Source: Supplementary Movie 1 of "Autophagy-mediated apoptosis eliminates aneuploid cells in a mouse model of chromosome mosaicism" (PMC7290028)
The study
The authors make mosaic mouse embryos containing both normal (diploid) and chromosomally abnormal (aneuploid) cells, and follow both populations before, during and after the implantation stages. Aneuploidy is induced with reversine, a spindle assembly checkpoint inhibitor, during the four- to eight-cell division; control embryos receive DMSO.

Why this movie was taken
To watch aneuploid cells live beside diploid ones. Four DMSO-treated and four reversine-treated cells were combined into an eight-cell chimera. Diploid cells carry a red membrane marker (mT/mG); aneuploid cells carry a green nuclear marker (histone H2B-GFP). At the late blastocyst stage the outer trophectoderm was removed by immunosurgery, and the inner cell mass was embedded in Matrigel and cultured in IVC medium. Spinning disk confocal, single panel. Imaging ran for 72 h, with stacks every 20 min at 2.5 µm intervals according to the methods; no clock or scale bar is visible in the frames supplied, and the period covered by these 11 frames and whether they are single planes or projections are not stated.

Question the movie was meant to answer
How do the green-labelled aneuploid cells behave among red-labelled diploid cells as the isolated inner cell mass develops in culture?

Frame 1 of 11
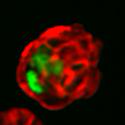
This is an isolated mouse inner cell mass, the group of cells that forms the epiblast (the future fetus) and the primitive endoderm (yolk sac). In an intact blastocyst these two lineages sort apart, with endoderm covering pluripotent epiblast, which then polarises and forms a lumen around implantation. Immunosurgery has removed the trophectoderm, and Matrigel supplies a basement-membrane-like surrounding.

The experiment asks whether cells with missegregated chromosomes survive this transition. Reversine blocks Mps1, so cells entered anaphase without properly checked chromosome attachments. In earlier chimeras followed through blastocyst maturation, apoptosis took about 41% of reversine-treated inner cell mass cells against about 20% of control cells, and enough normal cells in the mixture rescued development (PMC4820631).

At this point the aneuploid cells are still present and integrated. Their H2B-GFP chromatin lies grouped on one side, enclosed by diploid cells whose mT membranes outline most of the compact mass. Some diploid cells stretch along the surface, possibly as early endoderm. One aneuploid chromatin body near the edge is intense, elongated and curved; it could be condensed mitotic or dying chromatin, a flattened nucleus, or two touching nuclei. The deeper ones are dimmer and diffuse, perhaps because they lie out of focus. Aneuploid cells carry no membrane marker, so their borders cannot be traced, and no death is established yet.

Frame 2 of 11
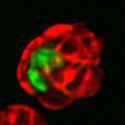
The aneuploid cells remain alive or at least physically intact in the inner cell mass, still grouped beneath the diploid surface cells. The intense, curved chromatin body keeps its length and place but looks less uniform, with a brighter upper lobe. With no compact plate or separating sets, this favours a flattened nucleus or two adjoining nuclei over mitosis, although the interval is unknown. It has not broken into fragments, so death is still unproven.

Deeper in the mass, H2B-GFP is brighter and more continuous, while the separate inner nucleus is harder to distinguish. Nuclei shifting into the imaged plane could explain this as well as real chromatin change. Small mT-positive patches lie among the H2B-GFP signal, probably diploid membrane wedged between or overlapping aneuploid cells; engulfment is possible but unsupported.

Diploid cells flanking the group now show two roughly parallel membranes along the outer edge, consistent with a flattened surface layer, possibly primitive endoderm. Diploid contacts elsewhere also look different. Cells may be rearranging, but a change of depth would alter the membrane pattern too, and the deeper nuclei brightening at the same time makes that a real possibility.

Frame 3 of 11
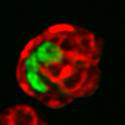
The aneuploid cells are persisting with largely intact interphase-like nuclei. The deeper H2B-GFP has resolved into a large rounded domain with dark gaps inside, most simply nucleoli, which exclude chromatin. Its dimmer inner side leaves room for a second, overlapping nucleus. A fainter chromatin region now links it to the intense elongated body, so at least three aneuploid nuclei probably lie in an arc beneath the diploid surface cells. Some may have moved into the imaged plane, so this is not evidence of division.

The elongated body looks smoother again, so its earlier lobing was not progressive fragmentation. The mT patches within the H2B-GFP have mostly gone, which makes overlapping or transient diploid membrane likelier than lasting engulfed material.

Inner diploid cells are still remodelling their contacts: membranes now meet in a V beside the aneuploid group, and the thick mT-rich junction has narrowed. This could reflect packing or early epiblast organisation, but neither a rosette nor a lumen is evident.

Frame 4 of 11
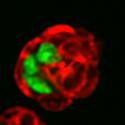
The aneuploid group now reads as three nuclei beneath the diploid surface cells, supporting the earlier count. The middle one is slightly brighter and marked off from the elongated one by a dark notch. The elongated nucleus has become longer, broader and somewhat dimmer, the opposite of the shrinkage expected in a dying nucleus; it may be flattening as an interphase nucleus, or part of a second one may be coming into view.

The deepest nucleus is changing most. Its dim inner side has become a small, ring-like H2B-GFP lobe mixed with mT signal, beside a brighter main body. This could be an underlying second nucleus, a micronucleus or lobe left by missegregation, or early fragmentation with diploid membrane around it; one frame cannot decide.

Next to it, diploid membranes have closed the open V into a thick mT-rich border around a small dark space. That could be a nascent lumen, but a narrowed cell profile is equally possible without a polarity marker. At the surface, diploid cells bulge outward more, so the outer layer is still reshaping.

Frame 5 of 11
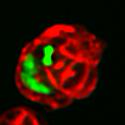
The deepest aneuploid cell has entered mitosis. Its large, mottled nucleus has condensed into one intense, sharp-edged H2B-GFP bar with a dark, chromatin-free zone on both sides, as expected of a metaphase plate seen edge-on in a rounded cell. Pyknosis would more typically give a shrunken ball or fragments, so frame 4's suggestion of early fragmentation now looks unlikely. The small ring-like lobe is no longer visible; it may have joined the plate, left the imaged plane or belonged to another cell.

Reversine acted days of development earlier, so this cell can still cycle and gather most of its chromosomes at the spindle equator. The slightly waisted plate shows no obvious stray chromosomes, but this resolution could miss some.

The other two aneuploid nuclei remain uncondensed, though blurrier, perhaps from a focus shift. The mT-rich border around the possible lumen has opened into separate pieces, which weakens that reading; mitotic rounding next door may have displaced these diploid contacts.

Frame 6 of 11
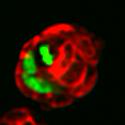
The dividing aneuploid cell is still in mitosis, with its chromosomes held together as one condensed plate. The H2B-GFP bar keeps its size but has tilted by about 30° and become more stepped along its edges, while chromatin-free cytoplasm remains on both sides. Spindle rotation would explain the tilt, and the stepped outline could reflect chromosomes still aligning or a slight twist of the plate. No sister sets have separated. With the frame interval unknown, this could be ordinary metaphase or a delay; a working checkpoint would hold anaphase until attachments are complete, and in reversine-treated mouse embryos checkpoint function returned after the drug was washed out (PMC4820631).

The other two aneuploid nuclei stay in interphase. The middle one is sharper again, so its earlier blur was probably focus. A small mT-positive spot overlaps its outer tip, most simply neighbouring diploid membrane.

Beside the mitotic cell, the separated mT pieces now form a continuous thick wedge reaching the plate's inner end. Diploid cells are probably packing around the rounded cell, or a broad membrane lies face-on; no lumen is established.

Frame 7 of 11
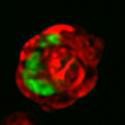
The aneuploid cell has left its metaphase-like state: the plate is gone, and two H2B-GFP bodies of very unequal size now lie under the thick diploid surface cell. Completed anaphase followed by decondensation fits only partly. Sister sets should part to either side of the plate, but both bodies lie beyond its outer end, toward the surface, and together hold well under half of the plate's H2B-GFP signal. Fragmentation of a dying cell, or a division whose second daughter is out of plane, is at least as likely. The small body could also be a micronucleus from missegregated chromosomes. Alternatively, the second daughter may lie against the middle aneuploid nucleus, whose signal has spread inward and become dim and patchy. Depth matters here, because a separate mT-positive body at the edge of view, bright until the previous frame, has also largely faded. Neither successful division nor death is established.

The elongated nucleus remains bright and broad, with a darker interior, consistent with interphase. Diploid membranes and mT-rich patches now border or enter the space the rounded cell held, and the wedge has narrowed into a V, as expected if neighbours repack when rounding ends. No lumen is evident.

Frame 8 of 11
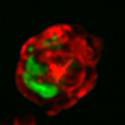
The aneuploid cell that was in mitosis now appears to be breaking up. The two H2B-GFP bodies seen after metaphase have given way to several small, dim, scattered pieces, whereas healthy daughters would re-form rounded interphase nuclei. This makes death during or soon after mitosis the likelier outcome. Some chromatin may instead have left the imaged plane: the neighbouring mT-positive body has faded further, membranes look softer in this frame, and there is no caspase marker.

The pieces lie among mT-positive membrane of the thick surface cells, and one sits in a small dark pocket next to the surface layer. Diploid neighbours may be engulfing the debris, as control cells did with reversine-treated cells in earlier mouse chimeras (PMC4820631), but overlap in depth would look the same.

The loss is selective so far: the middle nucleus is sharper and more coherent again, arguing against breakdown there. The elongated one stays bright and unfragmented and has begun to slide along the underside of the surface layer, away from the middle nucleus, while the diploid envelope keeps its orientation. Inner diploid membranes seem to have filled the V into a solid mT-rich wedge, through repacking or blur; no lumen is clear.

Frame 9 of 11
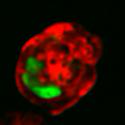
The fragments of the aneuploid cell that failed around mitosis have almost gone, leaving only a faint H2B-GFP trace beneath the thick diploid surface cells. Clearance of a dead cell fits the order of plate, pieces and near absence. Engulfment by diploid neighbours is a plausible route, since inner cell mass cells can internalise apoptotic cells (PMC8085119), but no enclosed debris is visible here, and pieces leaving the imaged plane would look similar.

The surviving aneuploid group is also changing. The middle nucleus has become shorter and blunter, with a small dim lobe toward the centre, which could be an overlapping nucleus, a micronucleus or early damage. The outer aneuploid cell has kept sliding beneath the surface layer, about 30° around the mass since frame 6, while the diploid envelope did not turn with it. The elongated chromatin now looks like a bright, smooth lens-shaped nucleus plus a dim crescent left behind along the surface, so it may be two nuclei that have drawn apart, as frame 1 allowed. Neither is clearly fragmenting.

Diploid cells have expanded the central mT-rich wedge into a broad mass with small dark holes, and those on the far side look granular and vacuolated. Membrane folding, vesicle traffic or debris uptake could explain this; a small hole could be a nascent lumen, but none is established.

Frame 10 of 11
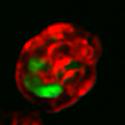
The diploid cells are remodelling the interior again. Their broad central mT mass has opened into separate thick bands, one curving around a rounded dark cell profile and two flanking a narrow slit. A slit between mT-rich membranes could be an early lumen, but it contains a faint, elongated H2B-GFP signal. That makes an out-of-focus aneuploid nucleus, or chromatin debris carried among or into diploid cells, at least as likely. The far-side diploid cells look less granular, so their vacuolated appearance was at least partly transient or focal.

Among the remaining aneuploid cells, the lens-shaped nucleus stays bright, smooth-edged and internally uneven, as expected of interphase, and its slide along the surface has nearly stopped. The crescent beside it has dimmed. The middle nucleus is smaller, less uniform and drawn to a point toward the centre, with an mT-positive spot at its edge. This could be early decline with diploid membrane closing around it, but the nucleus leaving the imaged plane would look similar. A very faint H2B-GFP spot still marks where the fragments of the mitotic cell lay under the surface cells. That cell remains the only probable loss so far.

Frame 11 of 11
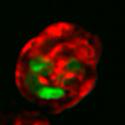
The middle aneuploid nucleus may now be declining: its H2B-GFP has become uneven, with a compact bright focus inside a dimmer, irregular area, and mT signal still overlaps its inner edge. Local chromatin condensation before death would look like this, but so would two nuclei overlapping in depth, and no separate fragments confirm death. The crescent has faded to a diffuse haze, from focus change or chromatin loss. The neighbouring bright nucleus persists as a blunt-ended, unfragmented body.

Among the diploid cells, the slit has rounded into a nucleus-sized profile whose H2B-GFP has brightened, so a nucleus coming into the imaged plane is now likelier than the early lumen considered in frame 10. Their central mT bands have broken into shorter pieces, through rearranged contacts or the same change of depth.

The last H2B-GFP trace under the thick surface cells has gone. By this frame, one aneuploid cell has probably died around mitosis and been cleared while others persist. A single probable loss shows that aneuploid neighbours need not die together, but it cannot set the pace of depletion or show whether diploid neighbours drive it.

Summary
The isolated inner cell mass is a mosaic in which diploid cells, outlined by mT membranes, surround a cluster of aneuploid cells marked by H2B-GFP chromatin. No clock is shown, so times are frame numbers only. In frames 1–4 the aneuploid cells persisted as at least three interphase-like nuclei beneath flattened diploid surface cells, possibly primitive endoderm. In frames 5–6 the deepest aneuploid cell held its chromosomes in what looks like a metaphase plate. By frame 7 the plate had become two unequal bodies displaced toward the surface, by frame 8 scattered pieces, and by frames 9–10 only a trace, which was gone in frame 11. Death around mitosis followed by clearance fits best. However, a separate mT-positive body beside the mass faded between frames 6 and 7, so a change of depth may account for part of the loss. From frame 6 to 11 the outer aneuploid nucleus slid about 35° around the mass beneath the surface layer, while the diploid envelope did not rotate. In frames 9–11 that nucleus stayed bright and intact, while the middle one became uneven and may be declining. Diploid contacts changed throughout, partly perhaps through depth. The mass stayed compact, with no confirmed rosette or lumen.

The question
This movie answers the question partly. Aneuploid cells can remain in the inner cell mass beside diploid cells, move within it and apparently enter mitosis (frames 5–6), but one was probably eliminated (frames 7–9). The authors' legend also describes apoptosis of one aneuploid cell, without pointing to it. Others persisted to frame 11, so loss was not simultaneous, but one event cannot show its pace. No diploid death was evident, yet diploid cells lack a nuclear marker, so their deaths could be missed and selectivity is not shown. The movie shows neither the death pathway nor whether diploid neighbours cause it. It also has no DMSO-only chimera for comparison, no confirmed z-coverage, and too few aneuploid cells to measure a rate.

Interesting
First, the loss followed apparent mitosis. The plate of frames 5–6 gave way to bodies both lying beyond its outer end, not to sister sets on either side. In the companion 16-cell chimera, an aneuploid nucleus likewise condensed into a spiky, mitosis-like mass one frame before breaking into bodies. Renewed missegregation or mitotic stress could trigger death. I am moderately confident of the sequence, less so of the cause. Full z-stacks with chromosome and caspase reporters, compared with DMSO-treated H2B-GFP cells, would test it.

Second, diploid neighbours may clear the debris. Fragments lay among mT membranes in frame 8 and were nearly gone in frame 9. Neighbouring cells can engulf apoptotic cells in mouse blastocysts (PMC4820631, PMC8085119), but the companion movie shows compact, bright, mT-overlapping beads for many frames, whereas these pieces were dim and vanished quickly. My confidence is low, because depth change looks the same. Three-dimensional tracking with a lysosomal marker, or blocking engulfment, would distinguish them.

Third, faint H2B-GFP appeared in a profile among far-side diploid cells in frame 10, then rounded and brightened in frame 11. An aneuploid nucleus entering the plane is likeliest, either a separate cell or a relocated daughter of the dividing one; engulfed chromatin is less likely. My confidence is low to moderate. Lineage tracking with photoconvertible H2B, plus a membrane marker in aneuploid cells, would resolve it.

